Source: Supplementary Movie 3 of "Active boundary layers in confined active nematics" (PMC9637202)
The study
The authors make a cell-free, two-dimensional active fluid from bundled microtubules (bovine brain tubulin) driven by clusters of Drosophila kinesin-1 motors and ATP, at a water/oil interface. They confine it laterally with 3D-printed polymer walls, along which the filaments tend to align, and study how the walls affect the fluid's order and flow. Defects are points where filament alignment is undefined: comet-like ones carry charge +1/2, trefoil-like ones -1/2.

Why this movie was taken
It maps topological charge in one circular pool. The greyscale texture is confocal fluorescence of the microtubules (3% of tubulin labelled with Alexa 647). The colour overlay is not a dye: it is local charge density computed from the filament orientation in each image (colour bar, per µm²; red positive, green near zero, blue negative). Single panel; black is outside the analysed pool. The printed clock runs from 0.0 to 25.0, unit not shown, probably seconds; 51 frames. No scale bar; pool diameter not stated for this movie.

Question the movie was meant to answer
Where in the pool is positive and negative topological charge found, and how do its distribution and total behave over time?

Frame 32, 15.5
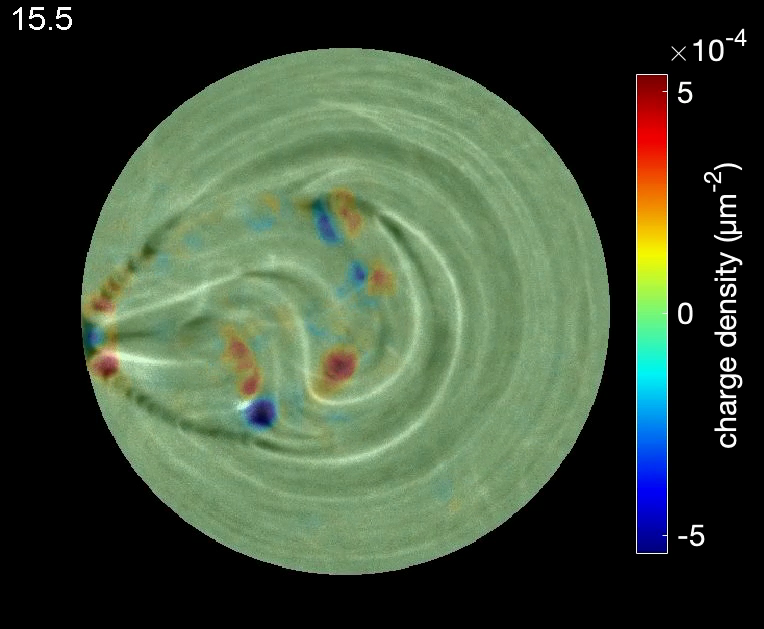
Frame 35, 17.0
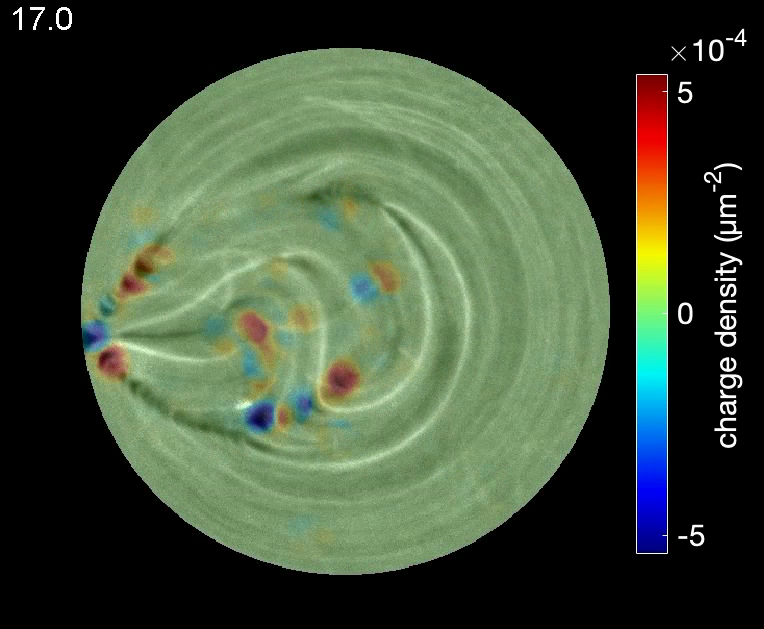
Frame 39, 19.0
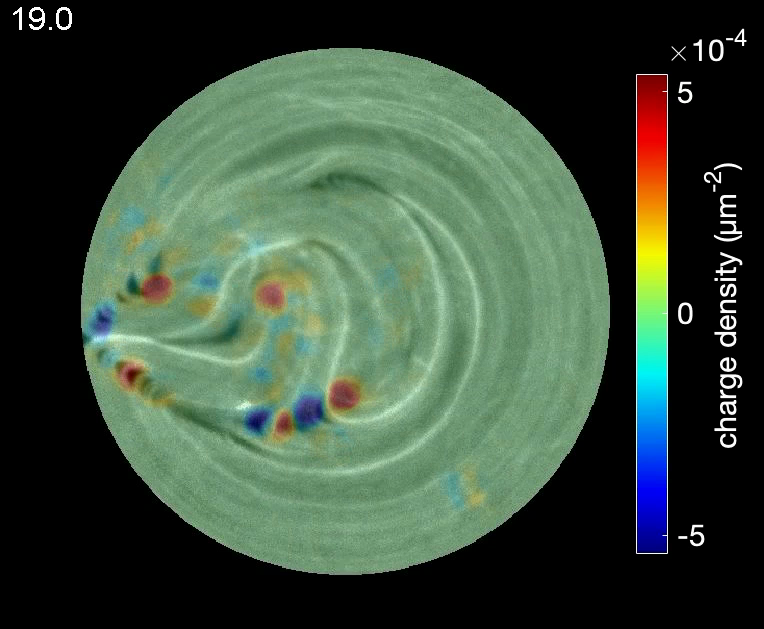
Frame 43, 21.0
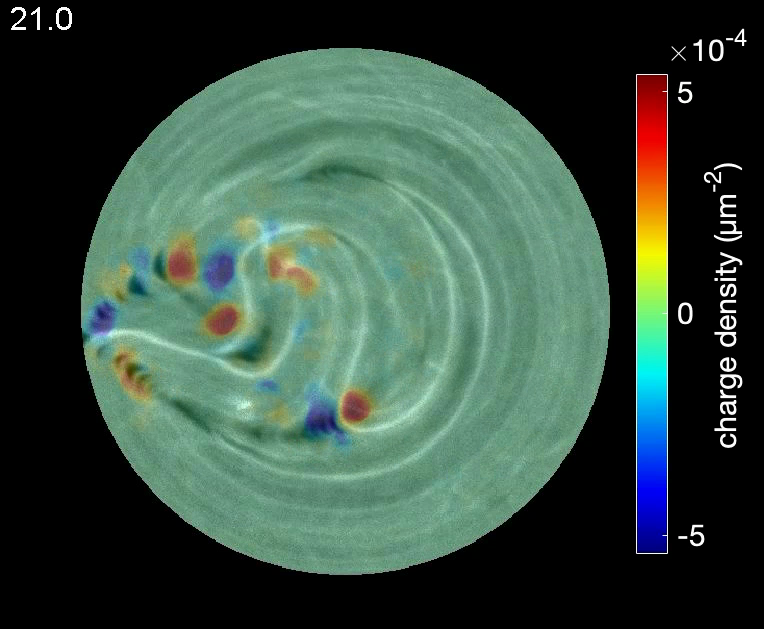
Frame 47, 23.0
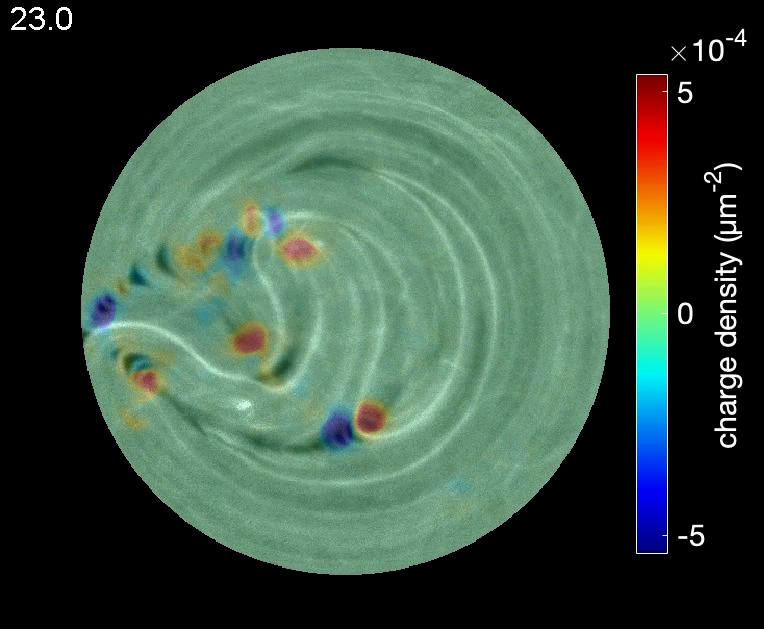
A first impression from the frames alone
Charge separates once one root remains: negative stays on the wall while positives leave along both seams. Seen: around 15.5-16.0 one negative sits at the root with a positive in the seam on each side. The far-flank positive then travels inward by about 22. The near-flank one stalls, then moves inward from about 22 to 25. The root negative stays throughout, while most interior charges are replaced. Known: a +1/2 is self-propelled and a -1/2 is not, so a wall that emits +1/2 defects and keeps the -1/2 should become a negatively charged layer around a positive interior. Inference: the root is a boundary defect source that sorts charge by mobility. The net of about +1 would then be an interior excess partly offset by wall charge, not a uniform property of the pool.

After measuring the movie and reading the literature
Wall keeps the negative, positive defects move off
In one event in one pool of motor-driven filaments, a negative alignment fault stays by the wall while the positive one on each side moves away from it, which the paper already reports as its main claim; whether positives generally stream off the wall this way was not shown.

A film of microtubules driven by kinesin pushes itself along. Where filaments aligned with a wall buckle, a pair of alignment defects appears: a mobile +1/2 and a -1/2. The first reader saw, late in this movie, a negative fixed at the wall root and a positive in each seam beside it moving away, and proposed that the root sorts charge by mobility.

The sighting holds, as one event in one pool. The root negative is found in 19 of 19 frames from 33 to 51. Two of two flank positives move off the wall: the far one from 35 to about 96 px, the near one from 18 to 69 px with a stall. Neither (0 of 2) is shown to reach the interior: the far one vanishes beside a negative and the near one is still beside the seam. A weak near-seam positive was present before the roots merged. That merger is the event drawn in the paper's Fig. 2i,j.

The wider claim is not established. Movie 3 is the 105-130 s window of Movie 2, so the long test is the same recording. Over 663 s the outer strip is net negative, -0.19 (-0.30 to -0.08) within 0.15 R, and charge near the root is negative while random wall positions give none. The long-average ring charge rises inward at 3 of 3 smoothing lengths. Against this, in the window of the finding itself the rise is absent at two of three smoothing lengths, and a third measure gives a small positive charge near the root, though it recovers only 0.40 of the total. The strip is well short of -0.5. Movie 5, the only independent pools measured, showed no excess in 0 of 4, with a method too weak there to decide.

Seam charges showed no steady outward stream over 663 s. I do not claim that they drift inward, because near the root the same measure also reads slightly inward along the plume axis; it finds outward flow only farther out. In Movie 3 the far seam moves inward before clock 15 and outward after. Seams are lined with dark voids, so some charge there may be spurious. The mobility cause is untested.

The biology is already the paper's main claim: walls polarized by -1/2 defects, +1/2 ejected, and a double-layer analogy. Fig. 2c shows the root negative and flanking positives. The radial profile and seam tracks are leads only.

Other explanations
1. Steady boundary source sorting charge by mobility (first reader). For: 2 of 2 flank positives move off the wall in f33-51; the paper says +1/2 are ejected and -1/2 stay. Against: a weak near-flank positive pre-dates the merger; the far one disappears beside a negative; the paper calls wall defects motile, and this root drifts along the wall. Long-run seam motion gave no outward stream: near the root -1.3 and -1.1 px per 1.5 s, i.e. toward it, in 2 of 2 seams; over the longer range -1.24 in one and -0.08 (-0.56 to 0.30) in the other. But the control on the plume axis is outward (+13.4) only over the longer range; near the root it reads -0.52 (-1.15 to -0.06), so the inward sign near the root is not trustworthy. About 12%.

2. Seam positives are mainly an orientation-map artefact of crimps. For: alternating weak spots on dark triangles; a reviewer noted no signal at wall defects. Against: the two tracked blobs carry about half charges and are followed for seconds. About 10% as the whole explanation.

3. The wall negative is mainly clipping or smoothing. For: root blob grows as it comes off the edge; no inward rise in this window at two smoothing lengths; opposite sign by charge density. Against: long-average strip and root-centred charge, synthetic control. Moving the mask in the authors' own analysis could not be done. About 8%.

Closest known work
PMC9637202 (opened; the source, and the only paper opened): same claim, same recording, same mechanism of ejected +1/2 and retained wall -1/2. Left over: the radial charge profile and the tracks of two seam positives, neither strong enough to stand as new.
PMC9929493 (not opened, abstract only): theory of +1/2 and -1/2 under activity gradients; -1/2 is non-motile in a constant gradient, and a sharp jump acts like a wall that traps both charges.
Opathalage et al. (source ref. 28, not opened; as described): confined +1/2 pairs replaced after pair nucleation.
The authors' reply cites earlier charge separation with -1/2 at step edges (their ref. 29, not opened).

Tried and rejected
Absolute charge from the overlay: net depends on assumed pool width (1.10 at 640 µm, 1.55 at 760 µm) and display offset. Smoothed charge density in Movie 2: recovers 0.40 of +1; near-root values are slightly positive, against the reading. Plaquette defects: about 28 positive and 26 negative per frame, mostly texture noise, so only net charge used; in the 105-130 s window net within 30 px of the root is 0.00 and the wall strip within 30 px is -0.28, no interval. Seam +/- asymmetry: possible root-tracking bias; symmetry best at an offset of 0 to 1 degree. Movie 5 ring winding: inconclusive. Coarse lag test (5-px bins): peak at zero, slight skew to the root. Fine lag test (2-px bins): axis control fails near the root, so drift toward the root is not claimed. Movie 3 lags: far seam -18 then +15 px, near seam -3 then +3 px per 1.5 s, the latter one bin.

